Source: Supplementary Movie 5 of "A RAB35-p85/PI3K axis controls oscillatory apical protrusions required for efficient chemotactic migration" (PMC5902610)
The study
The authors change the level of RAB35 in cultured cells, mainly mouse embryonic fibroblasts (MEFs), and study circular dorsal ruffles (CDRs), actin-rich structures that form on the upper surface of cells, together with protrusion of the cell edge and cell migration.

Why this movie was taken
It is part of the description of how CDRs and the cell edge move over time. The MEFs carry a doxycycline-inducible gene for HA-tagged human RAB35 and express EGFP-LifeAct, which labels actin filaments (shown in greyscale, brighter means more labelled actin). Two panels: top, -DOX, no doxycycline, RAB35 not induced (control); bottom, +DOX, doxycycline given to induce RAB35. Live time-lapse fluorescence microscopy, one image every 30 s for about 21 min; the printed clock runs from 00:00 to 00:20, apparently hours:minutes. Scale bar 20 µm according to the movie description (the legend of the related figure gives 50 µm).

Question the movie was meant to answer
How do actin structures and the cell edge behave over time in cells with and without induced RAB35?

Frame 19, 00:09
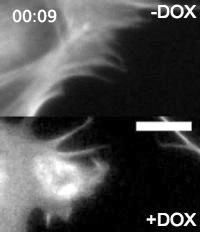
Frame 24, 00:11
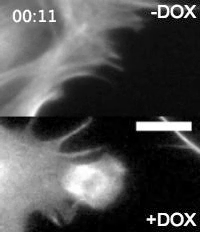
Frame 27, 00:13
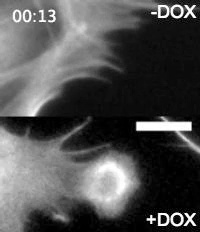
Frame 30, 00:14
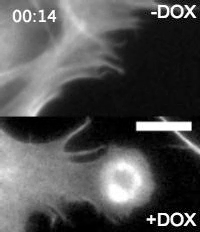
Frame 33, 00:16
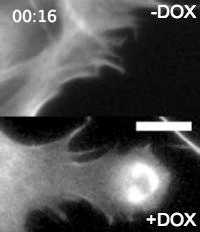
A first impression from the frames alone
One dorsal ring travels with the front for about 10 minutes instead of opening and closing in place. Seen: the ring first lies well behind the edge, catches up by about 00:11 to 00:13, then keeps a nearly constant gap of weaker LifeAct until 00:17, and the edge slows once the ring fills. Known: dorsal ruffles typically expand and close near their starting site within minutes. Inference: the ring may be a mobile actin-assembly zone that sets or follows the protrusion axis, locked to the edge by a shared Rac-type signal, membrane tension or bulk cytoplasmic flow. The unusual features are the steady spacing and the long travel, and the background explains neither.

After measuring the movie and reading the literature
Actin ring travels with advancing cell edge
In a cell making extra RAB35, a ring of actin on the upper surface follows the advancing cell edge for about eight minutes at the same average speed, which is what the authors made and plotted this movie to show; in their other movie of such a cell only some of the rings do this.

What cannot be tested comes first: these files hold no marker of actin flow, no Rac or lipid reporter and no perturbation, so why ring and edge move together remains open.

A circular dorsal ruffle is an actin ring on the upper surface of a cell. The first reader saw one travel with the leading margin of a RAB35-induced cell. The travel is real. The ring stands nearly still from frame 13 to 19 while the front creeps forward at 1.4 µm/min. It then outruns the front (4.7 against 3.3 µm/min), catches up by about frame 26, and the two advance at 3.56 and 3.60 µm/min until frame 36, when both stop. The gap settles at 11.6 ± 1.1 µm and shows no trend with any of nine threshold pairs. A neighbouring filament stays still, no frames are duplicated, and the uninduced cell shows neither ring nor comparable advance.

Several results narrow the claim. The run lasts about eight minutes, not ten. Step-by-step movements of ring and front are uncorrelated, which would be rare (3.5%) if they shared every step. The hole disappears from view at frames 20 and 34-35, but saturated pixels leave it unclear whether it closes. In Movie 4, 2 of 8 measured ring episodes make such a run, one with a shrinking gap; one more moves with an unsteady gap and five make no such run. In Movies 3 and 6 rings do not follow the edge.

The best explanation, inferred, is a propagating actin wave that stops short of the edge of a narrow protrusion. Catch-up argues against a ring simply riding on the sheet, and earlier work found fibroblast ruffles turning back 5-10 µm short of the edge or pinned there, often translocating as a whole. Simple confinement in a narrow tip fits nearly as well. The front was already advancing before the ring moved, so the idea that the ring sets the axis is not supported.

The source paper reports this directly. The movie is titled for it, the text says the ruffle moves 'in synchrony with the extended protrusion, with nearly identical speed', and Fig 3c gives the kymograph and speeds of 2.58 and 2.65 µm/min for 30 cells. Fig 9 even draws several rings in a row within one protrusion as travelling, oscillatory waves. Equal speed already implies a steady gap. My speeds are higher because they cover only the fast phase of one cell. What remains, a value for the gap and the catch-up, is minor.

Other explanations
1. Geometric confinement (about 20%; overlaps with the above): the ring fills a narrow tip whose size sets the gap. For: ring and tip of similar width here and in both Movie 4 runs; steps uncorrelated. Against: nothing decisive; tip width was not varied.
2. Passive carriage of a fixed ring by forward flow of sheet or cytoplasm (about 15%). For: equal speeds in frames 26-36. Against: ring faster than the front in frames 19-26 at all nine threshold pairs, changing shape. Not excluded for the later phase; my attempt to measure carriage from margins was too noisy.
3. Successive rings, each starting further forward, that look like one traveller (about 9%). For: hole lost at frames 20 and 34-35; the source model in Fig 9 draws several ring outlines in a row inside a growing protrusion. Against: the bright patch never disappears and its centroid moves forward without a break; saturation may fake the closures.
4. Imaging artefact of the travel (drift, splicing): below 1%.

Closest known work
Nearest: PMC5902610 (source; opened): same movie, same claim, quantified in 30 cells. Left over: the gap value and catch-up phase.
PMC4289068 (Bernitt 2015; passages opened): fibroblast CDRs translocate as a whole more often than not, breathe, stall near cell edges, and move at constant size and velocity on disk-shaped cells; wave speeds are of the order of lamellipodial speeds. Differs: no matched run with an advancing protrusion in the passages read. It contradicts the first reader's 'known' that rings close where they start.
PMC5481797 (Bernitt 2017; passages opened): CDRs reverse about 5-10 µm from the edge and can be pinned there. Differs: edge not described as advancing.
PMC6705860 (microglia; passages opened): dorsal waves at about 2.5 µm/min correlated with migration, but travelling rearward.
PMC6413885 (waves organise protrusions; not opened, search abstract only).

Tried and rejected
Front at threshold 120 failed from frame 25 on (it stops in the dim neck); not used. Carriage test from the top margin and the notch between filopodia was too noisy. Step correlation found no lead or lag; its power is limited, though shared steps would rarely give so low a value (3.5%). Automatic Movie 4 tracks merged rings and persistent bright spots, and a first lower-right track jumped to a neighbouring ring in frames 89-95; both were replaced by the eight boxed episodes, where the front is measured along a hand-chosen axis. The first Movie 6 run failed on its scale bar and was repeated in pixels.

